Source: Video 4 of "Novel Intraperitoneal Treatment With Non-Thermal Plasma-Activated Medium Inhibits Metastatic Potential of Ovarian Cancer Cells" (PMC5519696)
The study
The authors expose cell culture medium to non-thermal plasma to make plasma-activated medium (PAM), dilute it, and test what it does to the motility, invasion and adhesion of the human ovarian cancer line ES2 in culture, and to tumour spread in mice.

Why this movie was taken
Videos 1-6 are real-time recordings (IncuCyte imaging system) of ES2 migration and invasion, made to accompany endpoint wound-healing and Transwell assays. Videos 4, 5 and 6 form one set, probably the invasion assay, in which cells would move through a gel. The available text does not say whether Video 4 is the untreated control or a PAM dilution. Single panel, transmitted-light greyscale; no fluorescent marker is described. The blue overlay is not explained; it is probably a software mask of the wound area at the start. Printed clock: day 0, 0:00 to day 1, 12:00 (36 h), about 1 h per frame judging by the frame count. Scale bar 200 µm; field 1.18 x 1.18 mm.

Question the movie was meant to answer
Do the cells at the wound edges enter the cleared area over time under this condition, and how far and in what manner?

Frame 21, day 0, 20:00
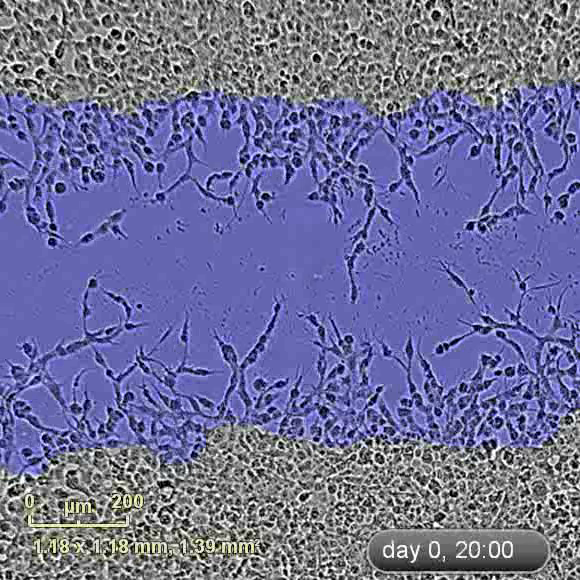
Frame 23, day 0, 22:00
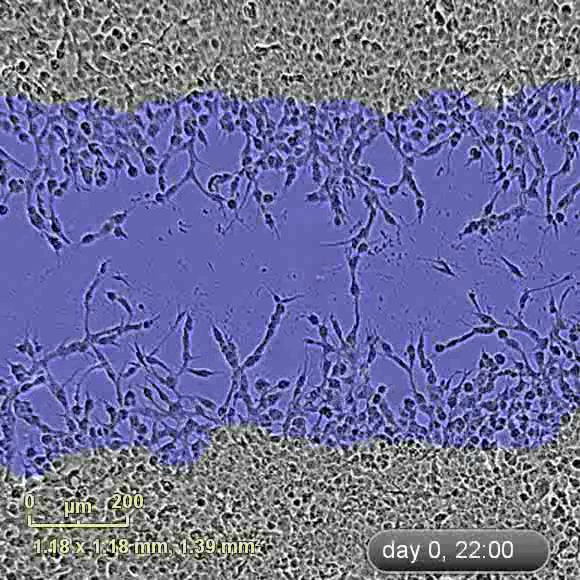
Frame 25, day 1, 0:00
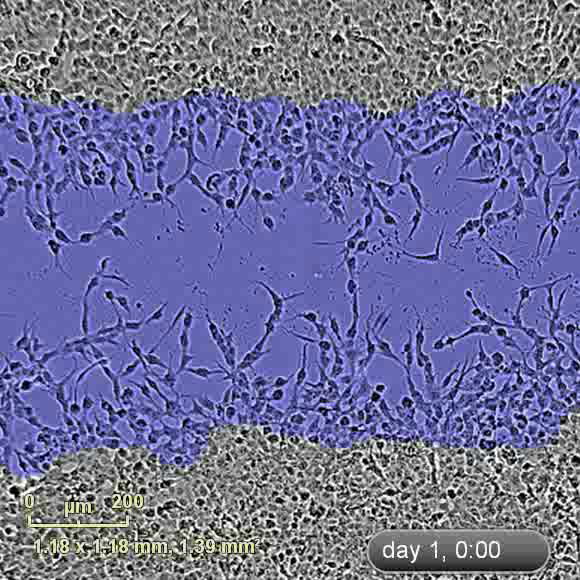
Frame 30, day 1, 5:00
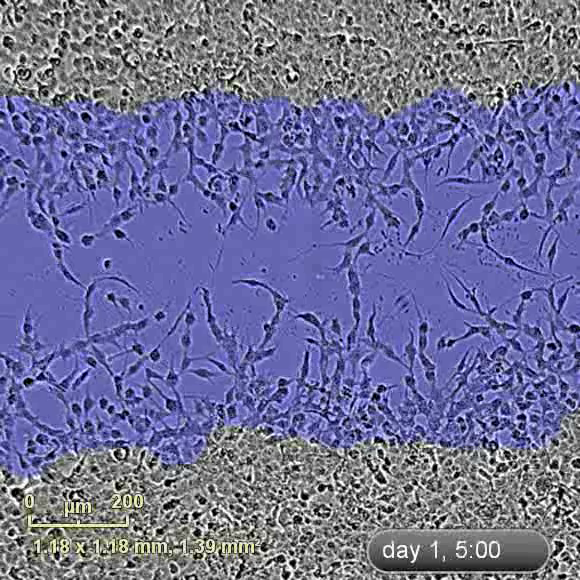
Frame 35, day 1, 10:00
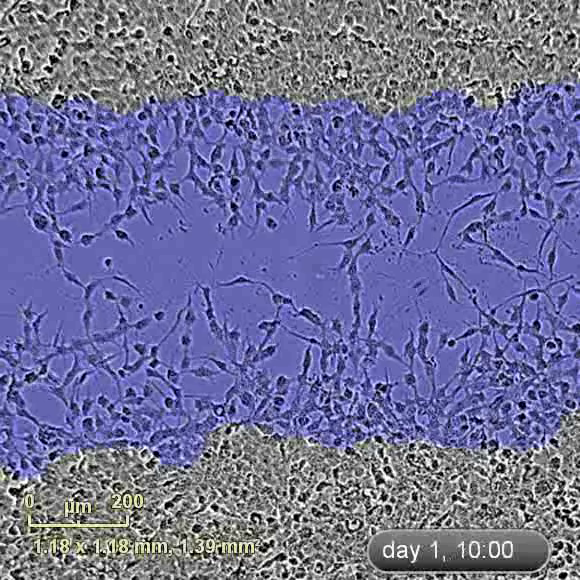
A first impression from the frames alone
A later process retraces the escape route of a leader that had already detached. Seen: the leader breaks free by 21 h, leaving a short beaded stump. It later crosses to an upper file, and by about 32 h a new process from the stump runs along nearly the same line to meet its tail. Inference: the leader left persistent guidance, either a matrix channel or retained membrane or adhesion trails. A shared pre-existing matrix direction or strain line would give the same picture without any trail.

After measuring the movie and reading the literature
Cancer cells re-use an escaped cell's path
In a gel-covered wound, an ovarian cancer cell broke away and about seven hours later another cell crawled along nearly the same line; five of seven hand-picked escaped-cell paths were re-used in this way, for reasons the movies cannot show.

Why the path is re-used is untested: nothing in these movies labels the gel or membrane or removes the leader, and a search for a visible trail found none. What is seen is the re-use.

Video 4 shows control ES2 ovarian cancer cells invading a cleared wound beneath Matrigel, imaged hourly. A branch of the lower front, at the right, carries a thin stalk with a bead, present by frames 13-15. A cell moves past the bead, is free by 21 h, and becomes the L-shaped cell. The line behind it stays open for about seven hours. At 29 h another cell passes the bead and moves out along it, coming close to the first cell's tail by 31-33 h. The reader's observation holds, with two corrections: the stump was older than the escape, and a whole cell followed, not only a process.

Occupancy of the leader's line rose from 0.00 to 0.70; no copy rotated about its base exceeded 0.33. With jitter up to 2.4 px, the match is good to about 10 um.

Of seven escapes marked by hand, five were re-used: three of four in Video 4 and two of two in Video 5 (PAM 1:64), the second of these marginal, since 7% of rotated paths did as well. One in Video 4, a short and weak test, and the one in Video 6 (PAM 1:8) were not. Only two of seven had a delay near seven hours. Two curved routes were followed round the bend, but there the cells were nearly touching. Selection was neither blind nor exhaustive.

A channel in the gel, deposits, or a hair-thin fibre could explain it. On the empty line brightness stayed within 2 grey levels of its neighbours, while thin tails elsewhere were detected; compression may hide a weaker one. The chief rival is attraction to, or contact with, the leader's tail: a second neighbour 30-36 um to the side aimed at the same junction, and in another escape the first follower came from a different base straight to the leader's rear. A shared gel direction also remains possible, as the old stalk already pointed that way.

The source text, Figure 2 and Supplementary Figure 2 report wound closure and density, not paths. Path re-use by cancer cells is published: breast cancer cells follow hyaluronan- and vesicle-coated trails, and a chain model weighs an opened path against contact. This is a real new example of a known behaviour, in ovarian cells under Matrigel; the seven-hour delay is its most useful feature. Labelled matrix and membrane, with early removal of the leader, would separate the causes.

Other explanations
1) Contact with, attraction to, or matrix tension from the leader's tail, about 30%. For: in A two followers, on and off the route, aim at the same junction; in C the first follower starts from a different base and goes to the leader's rear, the original line being filled later; in E the leader's tail lengthens back as the follower's process arrives; B and D have short gaps. Against: in A the on-route follower keeps to the leader's line within about 10 um. Not excluded. 2) Pre-existing direction in gel or substrate, or a stalk already pointing that way, about 15%. For: stalk present from f13-15; a neighbour grows roughly parallel in A. Against: bends followed in B and D; most rotated copies unused, though this null does not remove an orientation bias. 3) Chance, selection by eye, drift or splice, about 5%: routes were marked by hand after viewing; rotated and shifted copies and registration argue against it in A.

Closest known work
Nearest opened: PMC9091308 (passages): MCF10CA breast cancer cells leave hyaluronan- and vesicle-coated trails that follower cells step into, less so after hyaluronan removal. Same: a follower cancer cell takes a leader's path. Different: breast line, labelled and perturbed there; unlabelled ES2 ovarian cells under Matrigel here. Left as new: the cell line and setting, and a delay of about 7 h in 2 of 7 events. PMC3367809 (passages): neural crest chain model weighing an opened matrix path against filopodial contact; the path promotes but does not suffice. Same two rivals, in simulation. PMC7190671 (abstract opening only; full text not available): exosome reporter and pathfinding of migrating cells. PMC8257581 (not opened, abstract opening): migration guided by long-lived spatial memory. PMC10753497 and PMC10729874 (not opened): movement in collagen clefts and prefabricated microtracks.

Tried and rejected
Visible trail on the empty route: none in A, E or G, while thin tails were detected. Drift: jitter up to 2.4 px, cannot make the match but limits its precision. Stump made by the escape: rejected, it was older. Rotated and shifted copies of seven routes: C lies on crowded ground (rotated max 0.73, +30 px copy 0.81) and E is marginal (rotated max 0.81), so neither is strong. Gap windows of B and D are a single frame each. Routes and windows were hand-marked after viewing, not blind. Video 1 unusable as a no-overlay control. No PAM dose effect claimed: one escape in Video 6.

